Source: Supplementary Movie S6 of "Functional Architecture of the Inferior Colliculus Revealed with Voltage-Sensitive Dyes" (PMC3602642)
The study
The authors stain 150 µm brain slices of rat or mouse inferior colliculus (an auditory midbrain centre) with the voltage-sensitive absorbance dye NK3630, shock the incoming lateral lemniscal nerve tract, and record population activity with a 464-element photodiode array (about 1,600 frames/s).

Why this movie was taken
It tests whether a stimulus pattern chosen to suit one physiological cell type reveals a particular local circuit. Transverse slice, rat, P25; long train of weak shocks (40 Hz, 0.15 mA; 1 s in the legend, 1.5 s in the text). The pseudocolour map lies over a grey photograph of the slice. Green is set as baseline; towards blue is net hyperpolarisation, towards red net depolarisation. Colour bar at top. The white and grey boxes mark the pixels whose traces, in matching colours, are at the bottom, with a 200 ms time bar. The real-time interval between movie frames is not stated, and there is no printed clock or spatial scale.

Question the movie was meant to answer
Where and when does membrane voltage change across the slice with this stimulus, and what spatial pattern does any change take?

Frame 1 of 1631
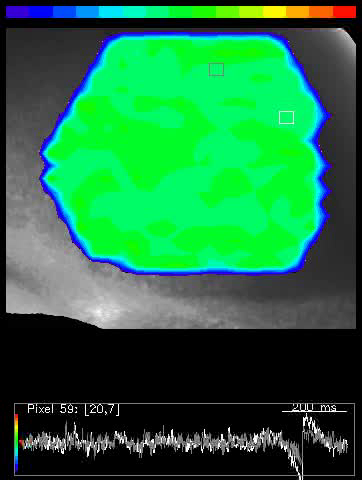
The inferior colliculus is the midbrain hub where ascending auditory pathways converge. Lateral lemniscal axons excite its neurons through glutamate but also carry GABAergic and glycinergic inhibition, and local GABAergic cells and collaterals reshape the result. In other recordings, intrinsic conductances make some collicular cells fire steadily, some only at onset, and some rebound after hyperpolarisation. NK3630 sits in the membranes of all the stained cells, so each diode reports the summed voltage of many somata, dendrites and axons, and of astrocytes, which add to this dye's signal within 5 ms in hippocampal slices (PMC4455916). Opposing changes can cancel, and "hyperpolarised" means only that the net balance is negative. The long, weak 40 Hz train asks whether sustained lemniscal drive favours one cell type strongly enough to expose its local circuit.

At this moment the population is at baseline: patches differ by only a step or two around zero with no coherent focus, probably noise plus spontaneous activity. The strongly negative rim follows the array's border and is probably an edge effect of the mapping, not inhibited tissue.

The traces already show the whole record, about 1 s, with the time marker at its start. For roughly 800 ms they stay near baseline, with a small ripple every 25 ms that matches 40 Hz shocks; then both sites swing negative, jump abruptly positive and decay. That jump is fast enough that an artefact must be considered.

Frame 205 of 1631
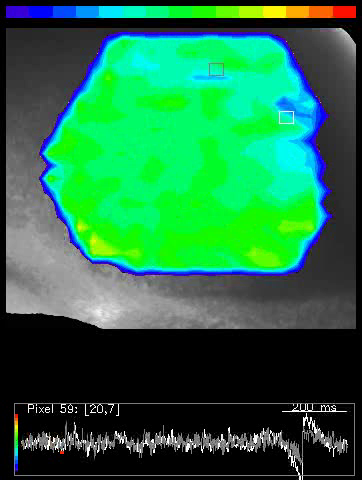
Lemniscal drive already evokes a local response that repeats with the train. Tissue at the margin just below the white site jumps net positive within 2–3 ms at about 11, 37, 61, 87 and 111 ms, then decays through each gap, by the last two to below baseline. This 25 ms spacing is that of 40 Hz shocks, so the five rises are best read as shock-locked although the shocks are unmarked. The later ones begin as a small spot at the extreme margin and widen inward within about 2 ms, and the jump grows from two or three steps of the range to about six.

A synchronous lemniscal volley opening glutamate receptors would rise this fast, and the synaptic potential would fade over the 15–20 ms seen here. Facilitating transmitter release could enlarge it. The negativity before the next shock could be inhibition or simply the baseline setting.

A second pattern appears with several shocks: a band through the grey site and the margin just above the white site go negative while the border with the paler tissue turns positive. Inhibition in neighbouring cells could do this, but so could a slight movement of the tissue edges at each shock.

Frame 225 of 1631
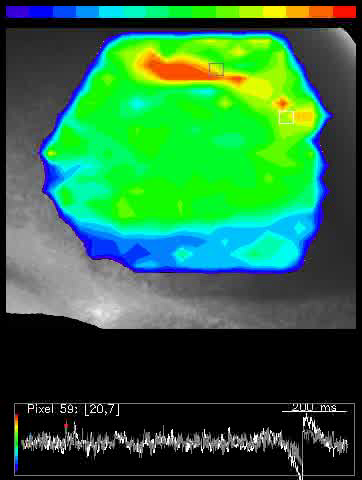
The sixth shock-spaced rise arrives, and it is far broader than the five before it. Most of the tissue first stays quiet, while the site below the white box is still in its negative phase between shocks. Then, within about 2–3 ms, that site reverses to net positive together with a band through the grey site and along the margin, while the whole lower margin, up to the border with the paler region, goes negative. Some 2 ms later the depolarisation below the white box is already fading, the band beside the grey site stays strong and the opposite negativity has deepened.

The onset comes about 25 ms after the previous rise, so it is tied to the train. An unusually synchronous lemniscal volley opening glutamate receptors would suit the speed, with the later deepening reflecting feedforward inhibition. Yet after earlier shocks the band went the other way, and here two opposite poles grow together across the slice. A brief twitch of the tissue or an optical disturbance at the shock could therefore be added to the local response. The traces show another brief peak roughly 25 ms ahead, one 40 Hz interval away, which fits shock-locking.

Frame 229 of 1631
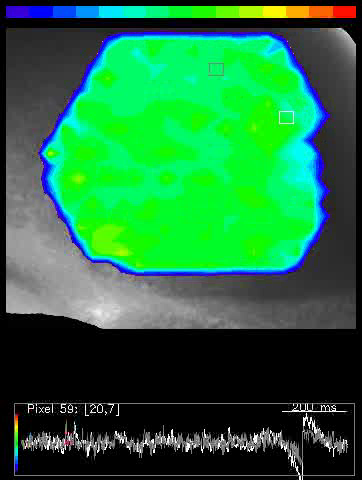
The recorded population returns almost to baseline within about 2 ms. Net depolarisation disappears from the band beside the grey site and from the margin near the white one, and the negative border toward the paler tissue collapses just as fast, leaving a faintly positive corner. A weak negative patch remains along the margin next to the white site, and most other tissue is back within a step or two of zero.

This loss narrows the explanation. A synchronous spike volley in lemniscal axons and their targets could pass in the roughly 5 ms the event lasted, but glutamatergic and especially GABAergic or glycinergic synaptic potentials usually outlast it. My suggestion that feedforward inhibition deepened the negativity now looks unlikely, because inhibition should have lingered after the depolarisation. A brief stimulus-related artefact or vibration would explain opposite signs vanishing together, though neither is proven. No sustained circuit response follows in these few milliseconds.

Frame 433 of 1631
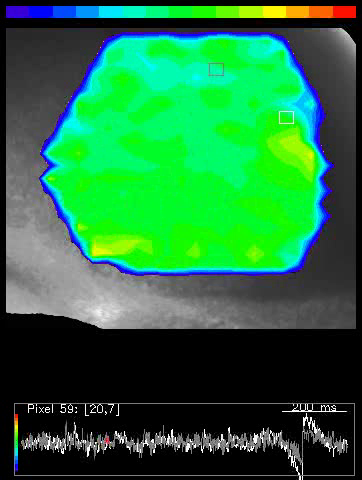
The collicular site below the white box keeps answering the train, now with its largest responses so far. It depolarises again about 4 ms on, then jumps at about 20, 46, 72, 96 and 121 ms, one 40 Hz cycle apart, and after each jump decays to net negative before the next. The jumps span about six to nine steps of the range. At the first, the focus reaches the top of the scale and tissue around the grey site joins it for only about 4 ms. The corner by the paler tissue usually brightens with the focus.

Fast rise, slow fall and steady following suit lemniscal EPSPs renewed by each shock, and their growth over the first several shocks suggests facilitation. The deepening negativity between them could be GABAergic inhibition or afterhyperpolarisation following stronger excitation, though it also depends on where baseline is set.

The band through the grey site behaves differently. It turns net negative for roughly 20 ms at a time after some shocks, alongside the margin above the white site, while the opposite corner is positive. Delayed inhibition could last this long, but the mirrored poles leave slight tissue movement possible for this wider split. The focus is positive now because the fifth shock-spaced rise came only about 4 ms ago.

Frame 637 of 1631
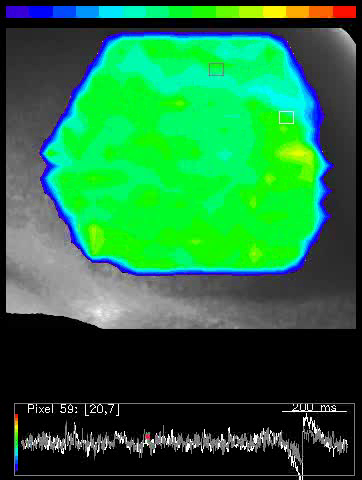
The collicular population carries two different rhythms. Tissue below the white site still answers every shock, jumping at about 20, 46, 70, 96 and 122 ms and decaying between, with jumps of roughly four to seven steps except a weaker one at 96 ms. These are again best read as lemniscal EPSPs.

The wider split moves more slowly and does not repeat with each shock. From about 25 to 45 ms, a band through the grey site and the margin above the white one becomes net positive while the lower margin turns negative. It cancels abruptly near 46 ms, as the next focal response starts. From about 70 to 105 ms the signs are reversed, and for some 10 ms before the last shock-spaced rise the band is positive again.

Excitation followed by GABAergic or glycinergic inhibition could account for the band alone. It does not readily explain why the opposite margin flips the other way each time, so slight tissue movement or uneven illumination remains likely for this split. That explanation need not extend to the focus, which responds during both positive and negative phases of the band. The grey site's trace shows the slow swings; the white site's varies less.

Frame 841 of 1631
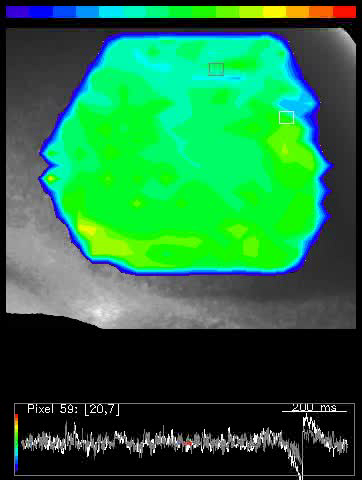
The collicular site below the white box continues to follow the train, but its responses shrink. It depolarises at about 20, 46, 70, 96 and 122 ms, each time rising within 2–3 ms and fading before the next, with jumps falling from about five steps of the range to three. Between these rises most of the slice sits within a step or two of zero.

Declining release from lemniscal terminals could cause this. In chicken inferior colliculus most lemniscal synapses depress when stimulated in pairs at short intervals (PMC6646678). Fewer axons reaching threshold or growing local inhibition would also reduce the response, and the movie cannot separate them.

The band through the grey site is negative in the first 10 ms, then stays near baseline for most of the interval. At the last rise it and the margin above the white site turn negative within about 2 ms, as the corner by the paler tissue becomes positive. Such speed would need inhibition that is nearly synchronous with the excitation; a slight shock-evoked movement of the edges would do the same. The traces vary too little at the boxed sites to show the focal response well, because the focus lies mostly beyond them.

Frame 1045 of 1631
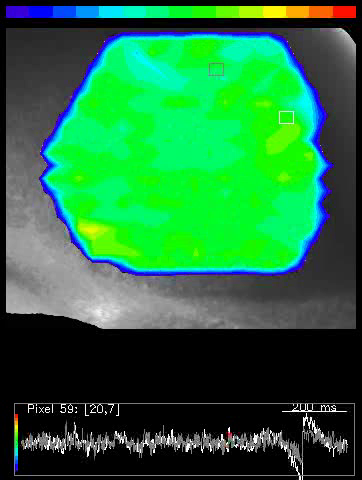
The collicular focus below the white site still responds at every 40 Hz interval, without building a lasting depolarisation. It rises at about 20, 46, 70, 96 and 120 ms and falls back to zero or below between most of them. The first jump is the smallest, about two steps, and the last the largest, about six, so the decline seen before does not continue steadily. The last is also accompanied by a very brief positive change around the white and grey sites, which makes the small peak in the traces.

Variable recruitment of lemniscal axons or changing release could produce such uneven responses; the weak shocks probably lie near threshold for some fibres.

The margin just above the white site is weakly negative after most shocks and recovers before the next, nearly opposite to the focus. The corner by the paler tissue rises with the focus but often stays positive longer. A patch of excited cells beside inhibited ones could form the local pair, although both lie on the array's edge and a small movement with each shock remains possible. The band through the grey site stays weakly negative for much of the interval, with no sustained response to the train.

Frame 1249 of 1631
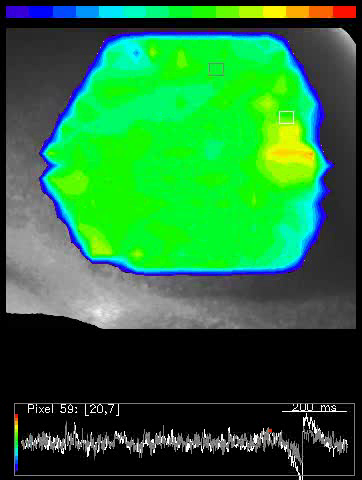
The collicular focus now depolarises in steps that climb on one another. Tissue below the white site jumps at about 20, 46, 70, 96 and 120 ms, still one 40 Hz cycle apart and about three or four steps each. The level just before each shock rises from clearly negative to positive, so the later responses peak higher and spread up to the white site.

Lemniscal EPSPs that decay incompletely before the next shock could sum this way, perhaps with NMDA-receptor current or waning inhibition. The jumps themselves hardly grow, so a rising floor explains the change better than stronger release. Upper-band tissue and the nearby margin are negative after the second shock-spaced rise, near 46–60 ms, and then lose that negativity.

However, the floor rises beyond the focus too: both boxed sites drift positive while the lower margin drifts slightly negative, about 35 ms before the large negative swing in the traces. Baseline drift, or filtering that spreads the later jump backwards in time, could lift the focus without any synaptic summation. The fast shock-locked steps are not explained by that drift.

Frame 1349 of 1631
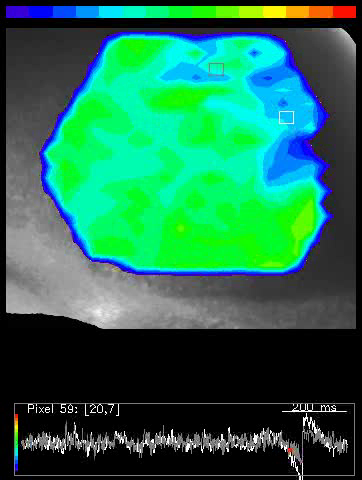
The collicular population now enters the record's first clear, growing shift: a net negativity across the upper band and the margin around the white site. Tissue below the white site still answers the train as this begins. It fades, jumps by about three steps near 20 ms, decays, and jumps again near 45 ms, but from a floor that is now falling, so the second response barely reaches baseline. Over the last 10–15 ms the negativity deepens from the grey site to the margin and engulfs the focus, while the lower slice stays near zero or becomes weakly positive.

The summed depolarisation does not last, so persistent NMDA-receptor current looks less likely, although the fast lemniscal responses continue.

Building GABAergic inhibition, perhaps with potassium-driven afterhyperpolarisation, could produce a regional decline lasting tens of milliseconds. However, both traces ramp down toward an abrupt positive jump about 35 ms ahead and then decay from the opposite sign. Zero-phase high-pass filtering of one sudden step, from movement or a stimulus artefact, would do the same, so inhibition is unproven.

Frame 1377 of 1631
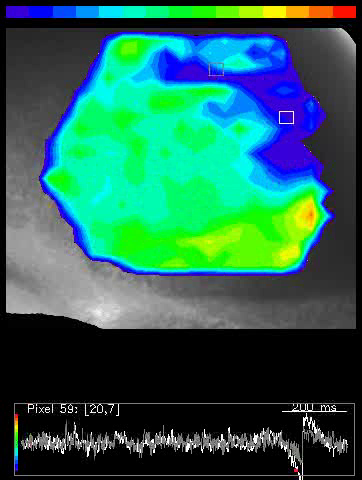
The collicular population becomes more strongly split over about 17 ms, with one more response to the train inside it. Net negativity deepens first at the margin below the white site. About 8 ms in, at the next 40 Hz interval, that site lifts by about two steps within 3–4 ms, the corner by the paler tissue brightens and the margin above the white site turns more negative, the usual pattern after a shock. The lift fades within 10 ms, and the negativity joins into one continuous curved band running through the white site to beyond the grey one. Meanwhile tissue in the lower margin turns clearly net positive and the central tissue stays weakly negative.

A local circuit in which lemniscal drive recruits GABAergic cells could hold such a confined band, as could summed afterhyperpolarisation, with excitation dominating in the neighbouring patch. The small lift shows that the focal input can still be seen on top of it.

However, both poles grow together in a layout resembling the earlier slow splits, and the jump is only about 20 ms ahead. A filtered movement or stimulus step would therefore fit too. If so, the same map should invert all at once at the jump, whereas synaptic inhibition should decay gradually.

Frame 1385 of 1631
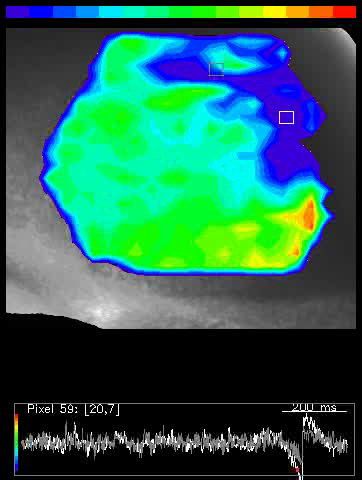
The collicular split is intensifying in place rather than spreading. Over about 5 ms, tissue in the lower margin becomes more strongly net positive. The negative band keeps its curved course, lengthens a little past the grey site and fills in along the upper edge. Its inner border wavers by a few patches without advancing into the central tissue, while a small island beside the grey site stays near baseline. The band is already at the bottom of the map's range, so further deepening there would be hidden.

Stable borders argue against a travelling wave of activity. A fixed group of cells held under GABAergic inhibition could keep such borders, but so could fixed tissue edges shifting slightly. The positive pole is not simply return current from the band, since NK3630 senses membrane voltage rather than extracellular field. It needs either its own depolarised cells or an optical cause. With the jump about 15 ms ahead, inhibition and a filtered artefact remain unseparated.

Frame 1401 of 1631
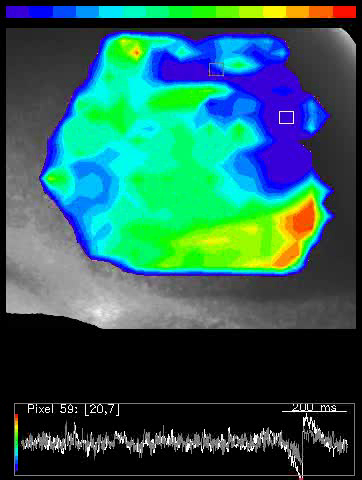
The collicular population nears its most polarised state, just before the jump. Over about 10 ms, net depolarisation at the lower margin strengthens and spreads along the edge. The negative band persists at the bottom of the range, and two small patches on its inner side deepen, but its outer rim and upper edge become less negative. A small positive spot also appears at the far upper corner, and tissue bordering the paler region becomes negative.

The changes at the rim, far corner and paler border repeat what those sites have tended to do in the last milliseconds before earlier shocks, and the next 40 Hz interval ends about now. They are therefore probably a shock-locked rhythm riding on the larger split, with separate behaviour from its two main poles. Whether that rhythm is synaptic or a slight shock-evoked movement is still open.

Separate groups of inhibited and excited cells could produce the large poles, perhaps through GABAergic and glutamatergic input, but no orderly spread links them. The white trace is now at its lowest, almost on the jump, so a filtered artefact still fits; whether the whole map inverts at once is the next test.

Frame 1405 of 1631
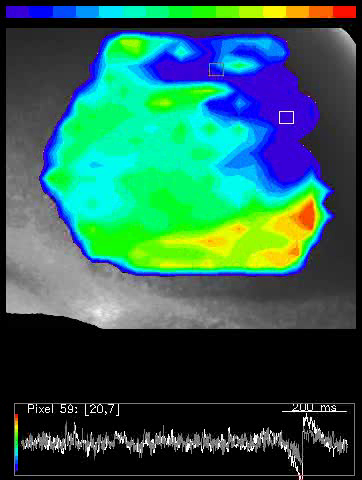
The collicular population holds its large split for another 2–3 ms, and the jump has not yet reached the map. The negative band still runs from beyond the grey site through the white one at the bottom of the range, and the lower margin stays net positive. That positivity reaches a little further along the lower edge while its peak shrinks slightly, too small a change to call spreading excitation.

Smaller sites change faster. The outer rim beside the white site turns deeply negative again, the far-corner spot weakens, and the corner by the paler region rises from clearly negative to about zero or just above. Together these match the change that followed earlier shocks, and they come at the next 40 Hz interval, so another shock has probably just acted. The focus below the white site should respond too, but it is pinned at the floor of the display, where a small rise would be hidden.

The two large poles are a different signal. Sustained GABAergic inhibition beside an excited patch could hold them this steadily, as could a filtered movement or stimulus step. The coming jump must still separate the two.

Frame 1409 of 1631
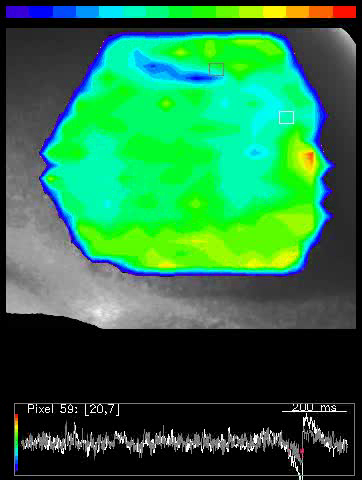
The jump reaches the map: the collicular population loses nearly all its net hyperpolarisation within about 2 ms. The band from beyond the grey site through the white one returns to within a step or two of zero across most of its length, leaving a negative strip beside the grey site. The positive pole at the lower margin shrinks too, while tissue at the edge just below the white site, deeply negative a moment ago, becomes net positive.

GABAergic or glycinergic currents and afterhyperpolarisation decay over milliseconds to tens of milliseconds, so their ending alone cannot explain this. The jump falls within a few milliseconds of an expected 40 Hz shock, roughly 3 ms later than the usual focal response, and the focus is again among the first sites to turn positive. A lemniscal volley therefore probably contributes there, but would not readily shrink the opposite pole at the same time. A shared step from movement or stimulation, with filtering that produced the earlier ramp, fits the large poles better.

The marker lies partway up the jump, so full inversion is still untested, and the leftover strip and new focus show that tissue sites do not all change equally.

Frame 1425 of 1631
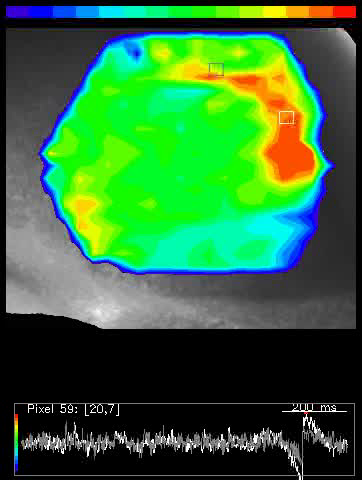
The collicular population completes most of the inversion, but in stages over about 10 ms. Tissue below the white site becomes strongly net positive within 2 ms and then holds nearly fixed borders. Positivity around the grey site appears with it, fades, then returns over the last 3 ms or so, joining the focus as one curved band through the white site. The lower margin loses its positivity at once, then turns slowly negative.

A lemniscal volley exciting the focus, then local glutamatergic recruitment along the band with inhibition in the lower margin, could give this order. The held focus also outlasts a single volley's spikes and would fit EPSPs.

However, the band and lower margin largely repeat the pre-jump map with signs swapped, as a filtered movement or stimulus step predicts. My test expecting simultaneous inversion was too simple, since slow tissue settling after a step could also stagger it. The growing band weakens a purely instantaneous artefact without proving a circuit.

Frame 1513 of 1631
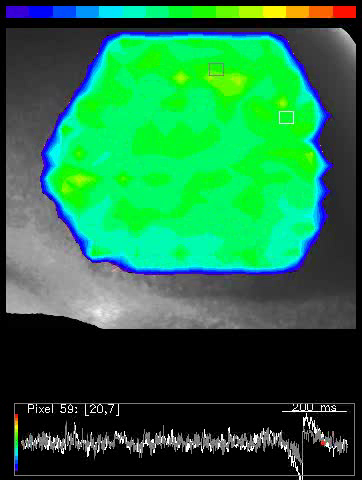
The collicular population relaxes back to baseline over about 55 ms, unevenly, and the train's rhythm shows through. Tissue below the white site stays at the top of the range for about 25 ms and falls to a moderate depolarisation by about 34 ms. It jumps again within 4 ms near 37 ms, then decays to near zero. The band through the grey site fades over the same period, leaving only weak patches, and the lower margin loses most of its hyperpolarisation.

The late jump falls exactly on the 40 Hz spacing, so it is best read as a renewed lemniscal response rather than a fluctuation in the decay. One interval earlier the corner by the paler border flashes positive, as it has with other shocks, while any response at the focus is hidden by the display ceiling.

Glutamatergic EPSPs with an NMDA-receptor component could decay slowly enough for the larger change. However, opposite poles decay together, and in the band and lower margin the fall closely mirrors the ramp before the jump in shape and size with the sign reversed. Symmetric filtering of one sudden step would give that, so a circuit response remains unproven for the large split.

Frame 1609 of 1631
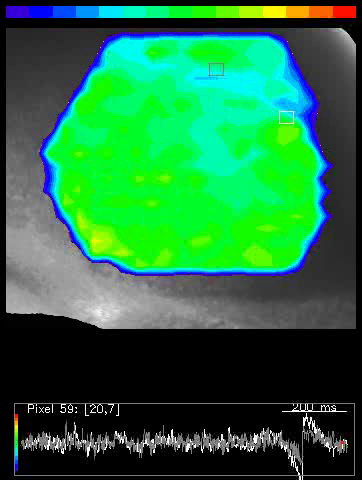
The collicular population does not settle at rest: over about 60 ms it overshoots into weak net hyperpolarisation along the upper band and the margin above the white site. Small shock-locked responses continue within this. Tissue below the white site lifts by about two steps near 7, 33 and 58 ms, one 40 Hz cycle apart, which leaves it weakly positive now. Each time, the margin above turns more negative and the corner by the paler tissue brightens, most clearly at the second; the corner can also brighten a second time before the next shock.

The focus therefore still receives lemniscal input, although its responses are now about a third or less of the largest early ones. Synaptic depression, fewer recruited axons or a change in the recording could all reduce them.

Afterhyperpolarisation or late GABAergic inhibition could cause the broader negative overshoot. However, the traces' slight dip here roughly mirrors their slight rise before the large negative swing, as zero-phase filtering of a step predicts. The opposite behaviour of the margin and corner recurs with the shocks, so vibration unrelated to the stimulus is a poor explanation, but a small shock-evoked movement is not excluded.

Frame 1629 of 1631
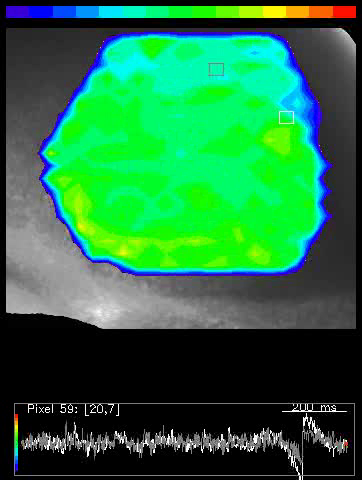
The collicular population ends near baseline with a faint split, partway through its last visible response to the train. Over about 12 ms, the focus below the white site stays weakly positive after the shock-spaced rise that ended the previous interval. The band's hyperpolarisation weakens slightly and returns as a weak positive strip spreads along the lower margin from the corner by the paler tissue. The margin just above the white site stays negative throughout.

The corner fades and brightens again within about 10 ms. It has often peaked twice in a 25 ms cycle, so this does not break the shock-locked rhythm. Late GABAergic inhibition in the band beside weakly excited tissue could make the wider pattern, but so could the overshoot of a filtered step.

Across the record, two signals should be kept apart. A small site below the white box repeats at the train's interval with a fast rise and slow fall, and probably reports lemniscal synaptic excitation. The large curved band and its abrupt inversion occur once, and movement or a stimulus artefact with filtering remains the simpler explanation for it. Without an unstimulated control or receptor block, neither can be assigned to a cell type.

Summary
Lateral lemniscal axons bring excitation and inhibition to the inferior colliculus, where local glutamatergic and GABAergic cells reshape it. NK3630 reports the net membrane voltage of all stained cells under each diode, glia included. The trace bar implies about 0.61 ms per frame, or about 1 s of recording. Through this second a small site at the margin below the white box jumps positive every 25 ms, the interval of the 40 Hz train. Each rise takes 2–3 ms, starts at the extreme margin and moves inward with a lag of roughly 0.6 ms, then decays over 15–20 ms. The jumps grow from about two or three steps of the range to six to nine over the first several shocks, then are mostly two to six. This fits lemniscal synaptic excitation with early facilitation and later decline. A slower split between the upper band and the lower margin comes and goes largely independently. From about 810–830 ms it becomes a strong curved band of net hyperpolarisation through both boxes, opposed by the lower margin. Near 865 ms the band loses that negativity within about 2 ms, and by about 875 ms it is net positive and the lower margin negative. Both fade by about 930 ms and overshoot weakly. Ramp and decay are near mirror images, so a movement or stimulus step spread by filtering explains this event most simply.

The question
The movie answers this in part. It shows two patterns. One is focal: tissue below the white box follows the train from the first 12 ms to the last frames, although in frames 1377–1465 the ends of the display range hide most of it. A repeating 25 ms waveform accounts for about half of that site's variation up to frame 1290. Traces at both boxes carry the same rhythm weakly. The margin just above the white box and the far corner opposite the paler border tend to change in the opposite direction, while the corner by the paler border rises with the focus. The second pattern is the band, negative in frames 1349–1405, largely inverted by 1409–1425 and faded by 1513. The central tissue changes much less. The regular timing ties the focal signal to the stimulus even though shock times are unmarked. Whether the band is a membrane-voltage response is not answered, and without an unstimulated control or pharmacology the movie does not establish that the stimulus selected one cell type's circuit.

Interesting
1. The focus might be a patch of lemniscal terminals and their targets. Its early growth and later shrinkage could reflect facilitation and then depression; both occur at lemniscal synapses in chicken inferior colliculus (PMC6646678). Confidence is moderate for a stimulus-locked response and low for the synaptic mechanism, since shock-evoked movement at the array's edge could share the timing and astrocytic glutamate uptake adds to this dye's signal (PMC4455916). AMPA, NMDA and glutamate-uptake block, tetrodotoxin, and imaging at a wavelength insensitive to voltage would separate them.

2. The margin above the white box falls as the focus rises. This could be inhibition beside an excited patch, arriving within a few milliseconds through lemniscal GABAergic or glycinergic axons or local cells. Confidence is low, because other edges show opposite changes too. GABA-A and glycine receptor block, with GAD67 staining of the same slice, would test it.

3. The band goes from net negative to net positive in much the same tissue, at about the time of an expected shock. Rebound depolarisation is a candidate: in rat collicular neurons it depends on T-type calcium channels and does not require h-channels (PMC7424072). Confidence is low: the jump is very fast, the lower margin swaps sign too, and the ramps mirror each other. Unfiltered optical data, repeat trials and whole-cell recording with T-type block would decide.

